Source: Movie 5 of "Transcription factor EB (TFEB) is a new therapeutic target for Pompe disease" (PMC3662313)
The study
Pompe disease is a lack of acid alpha-glucosidase (GAA), so glycogen accumulates in lysosomes. The authors introduce TFEB into GAA-deficient mouse muscle and examine lysosomes and autophagy.

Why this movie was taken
It serves as a comparison without added TFEB. Flexor digitorum brevis muscle of a GFP-LC3:GAA-/- mouse was electroporated with mCherry-LAMP1 only; 4-6 days later single live fibres were isolated and filmed by time-lapse confocal microscopy. Green: GFP-LC3, autophagosome marker. Red: mCherry-LAMP1, lysosome marker. Overlap appears yellow. Single panel. Printed clock 00:00 to 10:20, 63 frames, one per 10 clock units; probably hours:minutes (10 min per frame), since the paper describes hours of imaging. No scale given.

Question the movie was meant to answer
How do LC3- and LAMP1-labelled structures in a GAA-deficient fibre change in number, position and overlap during prolonged imaging?

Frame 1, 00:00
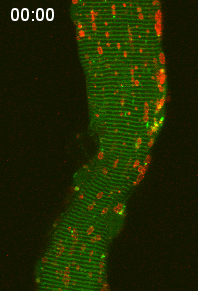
This is a single living flexor digitorum brevis fibre, a multinucleated cell packed with myofibrils, with its lysosomes sitting between the myofibrils and beneath the sarcolemma. Normally, LC3-bearing autophagosomes enclose cytoplasm, including glycogen, and fuse with lysosomes, where acid alpha-glucosidase breaks glycogen down to glucose. Without that enzyme, glycogen stays trapped, lysosomes swell, and in Pompe muscle autophagic material is known to build up as well. From its place among the study's films this is most likely Movie 7, a fibre given Flag-TFEB as well as mCherry-LAMP1, rather than a TFEB-free comparison. TFEB is invisible here, so the frames themselves cannot settle that.

At the start, the fibre already carries a heavy lysosomal load. Many LAMP1 structures are rings with dim centres, as expected of a limiting membrane around stored material, though the glycogen itself is unlabelled. Some line up in rows along the fibre axis, probably confined between myofibrils, while the largest crowd along one edge. Most GFP-LC3 lies in regular cross-bands, probably cytosolic protein distributed by the sarcomeres rather than autophagosomes, and the orderly bands suggest intact contractile architecture. Discrete LC3 puncta are few. LC3 and LAMP1 coincide mainly in an edge cluster, which could be fused autolysosomes or merely tightly packed neighbours. Time-lapse can now test whether these compartments move, fuse or clear.

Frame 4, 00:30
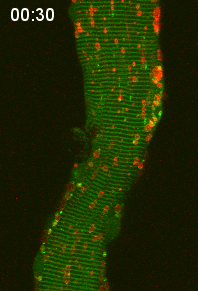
Over this half hour the lysosomes inside the fibre mostly stay where they are. The LAMP1 column near the crowded edge and the rings scattered through the interior keep their places relative to the cross-bands, shifting only with the fibre as a whole. Such immobility fits swollen organelles wedged between myofibrils, though ten-minute sampling would miss brief back-and-forth movements.

The margins look more changeable. LAMP1 rings and LC3 puncta appear along the opposite edge of the lower fibre, while part of the LAMP1 row across from them fades. This is probably the fibre rolling or shifting through the focal plane, not lysosomes forming and clearing. On the crowded edge, one LAMP1 group looks broader and more compact by 00:30, which could be clustering or a new optical slice; fusion is not shown. LC3 and LAMP1 still overlap in the nearby cluster, with LC3-only spots beside it, so there is no clear sign of clearance.

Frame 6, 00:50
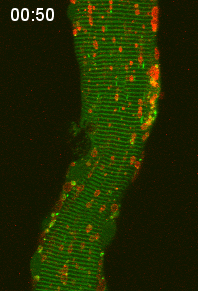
The fibre is behaving as two compartments: lysosomes held between myofibrils, and a looser population in sarcoplasm beneath the membrane. The interior LAMP1 rings and the short column near the crowded edge keep their places among the cross-bands while the whole fibre drifts slightly. Short LC3 streaks running lengthwise between neighbouring bands also persist, so they are stable structures, perhaps LC3 in narrow intermyofibrillar gaps rather than short-lived autophagosomes.

In the crowded edge pocket, where cross-bands are absent, LC3 and LAMP1 structures rearrange between frames. Separate rings at 00:30 become a tighter, more overlapping chain by 00:50, while the large LAMP1 group above stays put. Local jostling or docking is plausible, but a slight focus change could also blend neighbours, and no fusion is resolved.

The smooth, unstriated bulges along the margins are probably peripheral myonuclei, since GFP-LC3 is known to enter nuclei. The lysosomal load shows no evident clearance.

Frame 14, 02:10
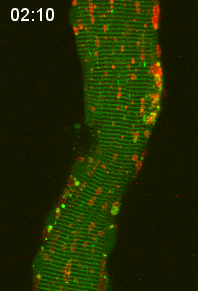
Autophagic compartments at the fibre margin are changing while the lysosomes between myofibrils remain trapped. Beside a peripheral nucleus, a faint LC3 patch next to a LAMP1 ring becomes a bright round body by 01:20, then a broader LC3-rich, ring-like structure by 02:10, still pressed against the LAMP1 ring. An autophagosome may be enlarging or merging with others while docked to a lysosome. LC3 recruitment to an existing swollen vesicle, or a focus shift, could look similar, though its persistence over several frames argues against flicker. The LAMP1 and LC3 domains remain partly distinct, so complete fusion is not shown. Along the opposite margin, LC3 puncta also become rounder and brighter.

In the crowded edge pocket, the mixed chain separates into groups, and its lower part gathers into a compact LC3–LAMP1 cluster by 02:00. These organelles can evidently move where myofibrils do not confine them, but contact and clustering bring no visible clearance. Interior LAMP1 rings and LC3 streaks hold their places.

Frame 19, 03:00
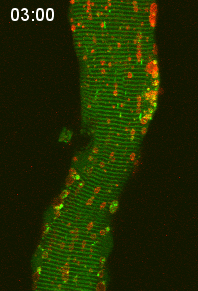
The clearest change is that LC3 and LAMP1 become more closely associated in the vesicle pair beside the peripheral nucleus. At 02:10 a LAMP1 ring capped an LC3-rich body. From about 02:20 the two read increasingly as one oval, and by 03:00 LC3 patches and LAMP1 share its outline. This fits an autophagosome fusing with a lysosome, although tight overlap or a tilted view could look the same. The oval neither shrinks nor disappears, so any fusion has not yet led to visible clearance.

In the crowded edge pocket, the compact lower cluster opens into a chain of small LC3–LAMP1 bodies, so these organelles regroup rather than steadily coalesce. The neighbouring LAMP1 column and bright LC3 bar stay put.

Along the opposite margin, large LAMP1 rings and an inner row stand out at 02:40, then weaken, probably through focus. The LC3-bearing fragment outside the notch is probably drifting cellular material, not demonstrated secretion by the fibre.

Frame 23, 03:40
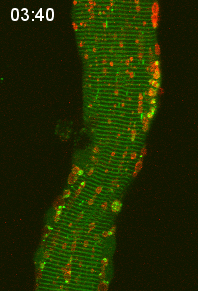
The LC3–LAMP1 organelles in the crowded edge pocket keep rearranging without being cleared. The middle cluster, compact at 03:10, loosens from about 03:20 and by 03:40 is a file of separate, often ring-shaped bodies under the membrane. Most still carry both markers, so these are probably autolysosomes or firmly docked pairs whose contents are not being removed. The apparent thinning by 03:40 should not be read as loss: the upper interior LAMP1 column and the outside fragment fade while LAMP1 rings sharpen along the narrowed margin, so the optical slice has probably shifted.

Beside the peripheral nucleus, the mixed oval becomes rounder, with LC3 patches spread across it. That fits a fused compartment rounding up, or a different section through the same body. GFP is known to be dimmed by acid and degraded in working lysosomes, so its persistence could mean poor acidification or digestion, but also LC3 still on the outer surface.

Interior rings and LC3 bars largely hold their places.

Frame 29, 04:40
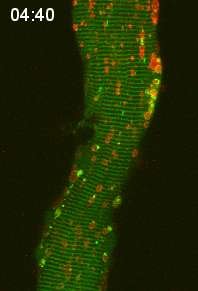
The lysosomes and autophagosomes beneath the membrane keep regrouping without clearing. In the crowded edge pocket, the file of rings splits in two: from about 04:00 the upper members pack into a LAMP1-rich mass, while those below draw into a tight LC3-rich chain, leaving a gap between them by 04:30. Individual outlines remain visible within both groups, so this looks like clustering rather than fusion into one large organelle.

The interior lysosomes mostly remain trapped. The upper LAMP1 column reappears from 04:10, while the lower column and its LC3 bar fade by 04:40. This exchange supports a shifting optical slice and argues that the earlier fading was not degradation.

Beside the peripheral nucleus, the rounded mixed body becomes a narrower oval with LC3 and LAMP1 brightest on different sides. It still has one outline, and the LAMP1-only ring that stood apart from an LC3 body at 02:00 has not re-emerged. A single fused organelle with uneven marker domains, cut at a new level, therefore remains the better reading, although two tightly apposed compartments could look the same. Its smaller profile alone does not show digestion.

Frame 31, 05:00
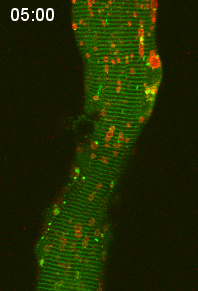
The fibre appears to lose much of its LC3–LAMP1 load at the crowded edge, but this is more likely a new optical slice than sudden digestion. The lower LC3-rich chain blurs at 04:50 and is mostly gone by 05:00. The mixed oval on the same side of the lower fibre vanishes with it, and the neighbouring nucleus fades too. A nucleus would not be cleared by autophagy, and meanwhile other interior LAMP1 rings and an LC3 bar come into view.

Within the pocket, the upper LAMP1 mass stays dense and a compact LC3–LAMP1 knot remains below it. The unstriated gap between them is now wider and smooth, perhaps organelle-poor sarcoplasm or a nucleus entering the slice. Some organelles may have moved out of it, but the shift hides their paths.

Near the notch, an LC3 spot stays pressed against a LAMP1 ring throughout without spreading over it, so contact can last without visible fusion.

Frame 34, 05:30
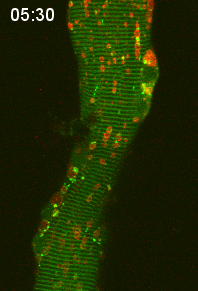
The LC3–LAMP1 organelles in the crowded edge pocket appear gathered at the ends of myonuclei. From 05:10 the smooth gap becomes a rounded, unstriated body, with a second, fainter one below the knot. If both are nuclei, the upper LAMP1 mass caps one and the LC3–LAMP1 knot sits between them. In muscle, microtubules are known to arise at nuclear envelopes, so tracks there may collect these organelles, or the nuclei may simply leave the only free sarcoplasm. The knot tightens and loses its lower tail, while LC3 spots become prominent on the upper mass's inner side. Both persist without visible clearance.

Along the opposite margin of the lower fibre, large LAMP1 rings with LC3 puncta beside them sharpen by 05:30. Their dim outlines were already present, so they are probably coming into focus rather than forming.

Near the notch, LC3 now seems spread along part of the LAMP1 ring, so my "contact without spreading" reading is less secure. Interior lysosomes and LC3 bars stay put.

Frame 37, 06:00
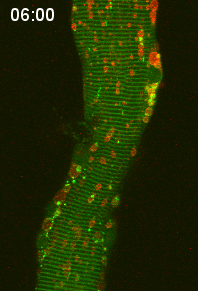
The autophagic load that seemed to vanish around 05:00 is still in the fibre. Small LC3–LAMP1 bodies appear below the internuclear knot by 05:50, and by 06:00 they form a full chain of rings beneath the membrane. In the same interval the mixed oval on that side of the lower fibre returns along with its neighbouring nucleus, while the faint second nucleus below the knot disappears and several interior LAMP1 rings weaken. This joint return points to the optical slice moving back, so the knot's lost tail at 05:30 was probably hidden rather than gathered in. Some chain members may still have moved, since their arrangement differs from before.

The bodies return still carrying both markers, which argues against rapid clearance while out of view. On the opposite margin, a round LC3 body lies within the outline of a large LAMP1 ring, yet stays compact. It could be undigested cargo inside the lysosome or an autophagosome lying over it. The LAMP1 column near the crowded edge and the neighbouring LC3 bar stay put.

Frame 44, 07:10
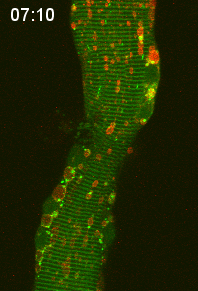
Autophagic structures are now multiplying in the lower fibre: from about 06:20 LC3 puncta become more numerous along both margins and between nearby myofibrils, and LC3 spot area across the fibre rises by about a third between 06:10 and 07:00. New autophagosomes or slower removal of old ones would both do this. A changing slice probably adds to it, but the cross-bands barely brighten, so a general gain in signal does not explain it.

A lysosomal fusion is likely along the opposite margin. Through 06:50 a small ring carrying LAMP1 and LC3 sits against a large LAMP1 ring; at 07:00 it is gone and the large ring is fuller, staying so at 07:10, though the small ring could have slipped behind. Neither compartment visibly empties.

In the large ring above, the LC3 body becomes patches and puncta mostly at the rim, which weakens my "undigested cargo inside" reading and favours LC3 structures docked on its surface. These big lysosomes lie against the sarcolemma with nuclei between them.

By 07:10 the crowded pocket again shows a knot between two nuclei, its chain hidden, and the mixed oval, LC3-rich from 06:40, shrinks with it. This repeats the earlier slice shift, so it is not degradation.

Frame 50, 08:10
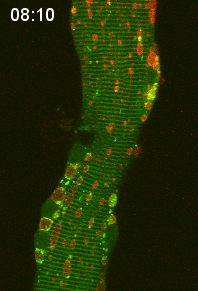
The fibre's autophagic surge continues. LC3 puncta multiply along the margins and start to appear between myofibrils of the lower fibre, and LC3 spot area rises by roughly another third between 07:10 and 08:10. It is now nearly twice that at 02:40, when a similar slice showed the same nuclei and marginal rings, so drift alone is unlikely to account for it. Either more autophagosomes are forming or fewer are being consumed; LC3 alone cannot separate these.

Two neighbouring lysosomes between the myofibrils probably fuse. In the column beside the crowded edge, two stacked LAMP1 rings stay separate through 07:50, then share one elongated outline at 08:00 and 08:10, while nearby interior rings barely change. A tilt that hides the partition remains possible. The merged body does not shrink.

Beside a nucleus on the opposite margin, a long, lumpy LAMP1 oval sharpens from about 07:40. Its faint outline was already there around 02:40 and 06:40, so it is coming into focus rather than forming.

The big marginal LAMP1 bodies press against the sarcolemma with LC3 mainly at their rims, as expected of autolysosomes, or lysosomes with attached autophagosomes, held at the membrane. No release is seen. In the crowded pocket, the lower nucleus fades as mixed rings reappear, another slice shift.

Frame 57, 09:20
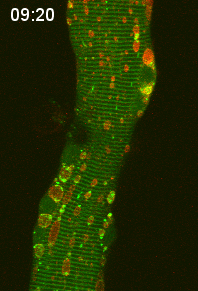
The LC3 surge levels off at a high plateau. From about 08:20 LC3 spot area stays about four times that at the start, although the opening slice showed less of the margin. Puncta and short chains now occupy the spaces between myofibrils of the lower fibre as well as the margins, so autophagic structures have become abundant in the contractile interior and not only at the crowded edge. A plateau could mean that formation has slowed or that fusion now keeps pace.

In the column beside the crowded edge, the elongated LAMP1 body keeps one outline, which strengthens the fusion reading. Fusion is not automatic: two small LAMP1 rings stacked in the fibre's interior stay separate. In the crowded pocket, the lumpy LAMP1 mass forms a rounded oval by 09:20, but nuclei sharpen and the mixed chain shortens at the same step, so a slice shift contributes.

On the opposite margin, the large LAMP1 bodies stay against the sarcolemma, and LC3 spreads in patches across several of them. A more grazing view of surface-associated LC3 could explain this without cargo entry.

Outside the notch, a faint sphere with a LAMP1-bearing rim becomes clearer. It may be a membrane bleb from the fibre or an attached cell; its origin is not seen, so it does not demonstrate exocytosis.

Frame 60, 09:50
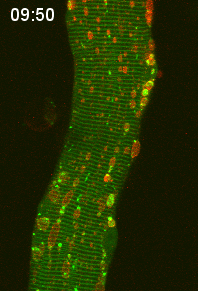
The fibre keeps its lysosomal load and its many LC3 puncta, and the sudden rearrangement at 09:50 is best explained by the fibre rolling or the slice moving to another depth. In one step, the nuclei in the crowded pocket give way to a chain of LC3–LAMP1 rings, striations fill the notch and the upper LAMP1 column disappears. The large rings on the opposite margin dim in the same step, so this is not clearance. LC3 puncta between the myofibrils stay plentiful across the jump, so the autophagic surge is not confined to one slice.

A large LAMP1 oval at the narrow waist did not form suddenly either: a blurred LAMP1 patch was already just beyond the edge there at 09:30–09:40. The small dim LAMP1 body just outside the crowded pocket is not a new release: it has sat beside the same stretch of membrane, coming and going with focus, since the first frame. It could be a membrane bulge or attached material, and exocytosis is not shown.

In the lower fibre's inner row, a small LAMP1 profile and the longer one below it become one smooth spindle by 09:40, which persists at 09:50. This may be another fusion within a myofibrillar lane, but the neighbouring big ring is already dimming, so a tilt that hides the boundary is a strong alternative.

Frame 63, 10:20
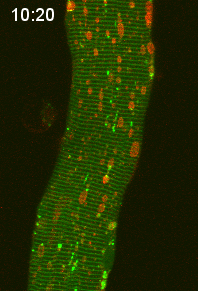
The fibre ends the recording still loaded with lysosomes, while its slow roll or depth shift continues. The LC3–LAMP1 chain in the crowded pocket dims step by step to a small remnant, and the mixed oval and big opposite-margin rings fade too. Meanwhile LAMP1 rings emerge between the myofibrils, several in lengthwise files, together with clusters of LC3 puncta and short streaks. Such opposite changes argue for a new plane rather than clearance beneath the membrane and new formation inside. Total LC3 spot area falls from its peak in the same steps, which for the same reason is no evidence that the autophagic surge has ended.

This plane shows that autophagic structures also lie deep in the contractile core. The sparse puncta of the opening and the many seen now are not only a difference of slice, because most of the rise came before this shift. Many here sit near LAMP1 rings without overlapping them, perhaps autophagosomes yet to fuse.

The spindle in the lower fibre's inner row blurs away, so its suspected fusion cannot be followed. Overall, the movie supports a rise in autophagic structures, confinement of interior lysosomes, large LC3-bearing lysosomes held at the membrane and perhaps occasional fusion, without convincing clearance or release; shifting depth prevents a reliable count.

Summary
In this GAA-deficient fibre, lysosomes occupy two settings. Those between myofibrils are confined and mostly hold their places; those beneath the membrane, often near nuclei, can regroup. At 00:00 the fibre already holds many LAMP1 rings, probably lysosomes swollen with unlabelled glycogen, but few LC3 puncta. The main change over the movie is a surge of LC3 structures: LC3 spot area roughly doubles by 02:40, partly as more of one margin comes into view, then climbs again from about 06:20 to a plateau near four times the start by 08:20, first at the margins, then also between myofibrils. Beside a nucleus, a LAMP1 ring and an LC3 body become one oval at 02:20–02:30 that afterwards keeps a single outline, so autophagosome–lysosome fusion is likely. Probable lysosome–lysosome fusions follow at 07:00 on the opposite margin and at 08:00 in an intermyofibrillar column. Large LC3-bearing LAMP1 bodies lie against the sarcolemma for hours. No product visibly empties. Apparent losses at 05:00 and after 09:50 accompany changes in nuclei and striations, fitting a depth shift or roll.

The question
The movie answers this partly. Number: LC3 structures clearly increase, including between slices that show the same nuclei and rings (02:40 and 08:10), though LC3 cannot tell faster formation from slower removal. LAMP1 number stays unknown because the slice moves; marginal LAMP1 area was similar at 02:40 and 08:00, so growth of the load is not shown. Position: interior LAMP1 structures mostly stay put while edge structures rearrange, and large ones remain at the membrane. Overlap persists in the edge pocket and at marginal bodies, while many LC3 puncta lie apart from LAMP1 at 10:20. Nothing shows clearance or exocytosis, though neither is excluded. The fibre most likely received Flag-TFEB, since the file fits the study's Movie 7 on autolysosomes docking at the plasma membrane rather than the TFEB-free Movie 5. LC3 puncta also surge in the study's films of fibres without added TFEB, so the surge here cannot be credited to TFEB.

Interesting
1. Large marginal LAMP1 bodies press against the sarcolemma with LC3 around their rims (08:10). TFEB is known to promote docking of lysosomes at the plasma membrane and their exocytosis (PMC4135233), so these may be docked autolysosomes; LC3 may instead be conjugated directly to damaged lysosomal membranes (PMC10561555). The arrangement is clear, its cause and any release are not. A surface LAMP1 luminal-domain antibody on unpermeabilised fibres would test release; loss of ATG16L1's WD40 domain would test direct conjugation.

2. Large lysosomes and mixed clusters gather at the ends of nuclei (05:30, 07:10, 08:10). Microtubules arising at nuclear membranes and Golgi elements in these fibres (PMC6759837) may collect them, or nuclei may leave the only free sarcoplasm. I am moderately sure of the arrangement, not of active transport. Nuclear and microtubule labels, with nocodazole, would test it.

3. A faint sphere with a LAMP1-bearing rim grows clearer outside the notch from about 08:10 to 10:20. It may be a bleb shed by the fibre or an attached cell; I cannot tell which. A membrane dye and a viability dye with volumetric imaging would show whether it is continuous with the sarcolemma and whether the fibre is intact.

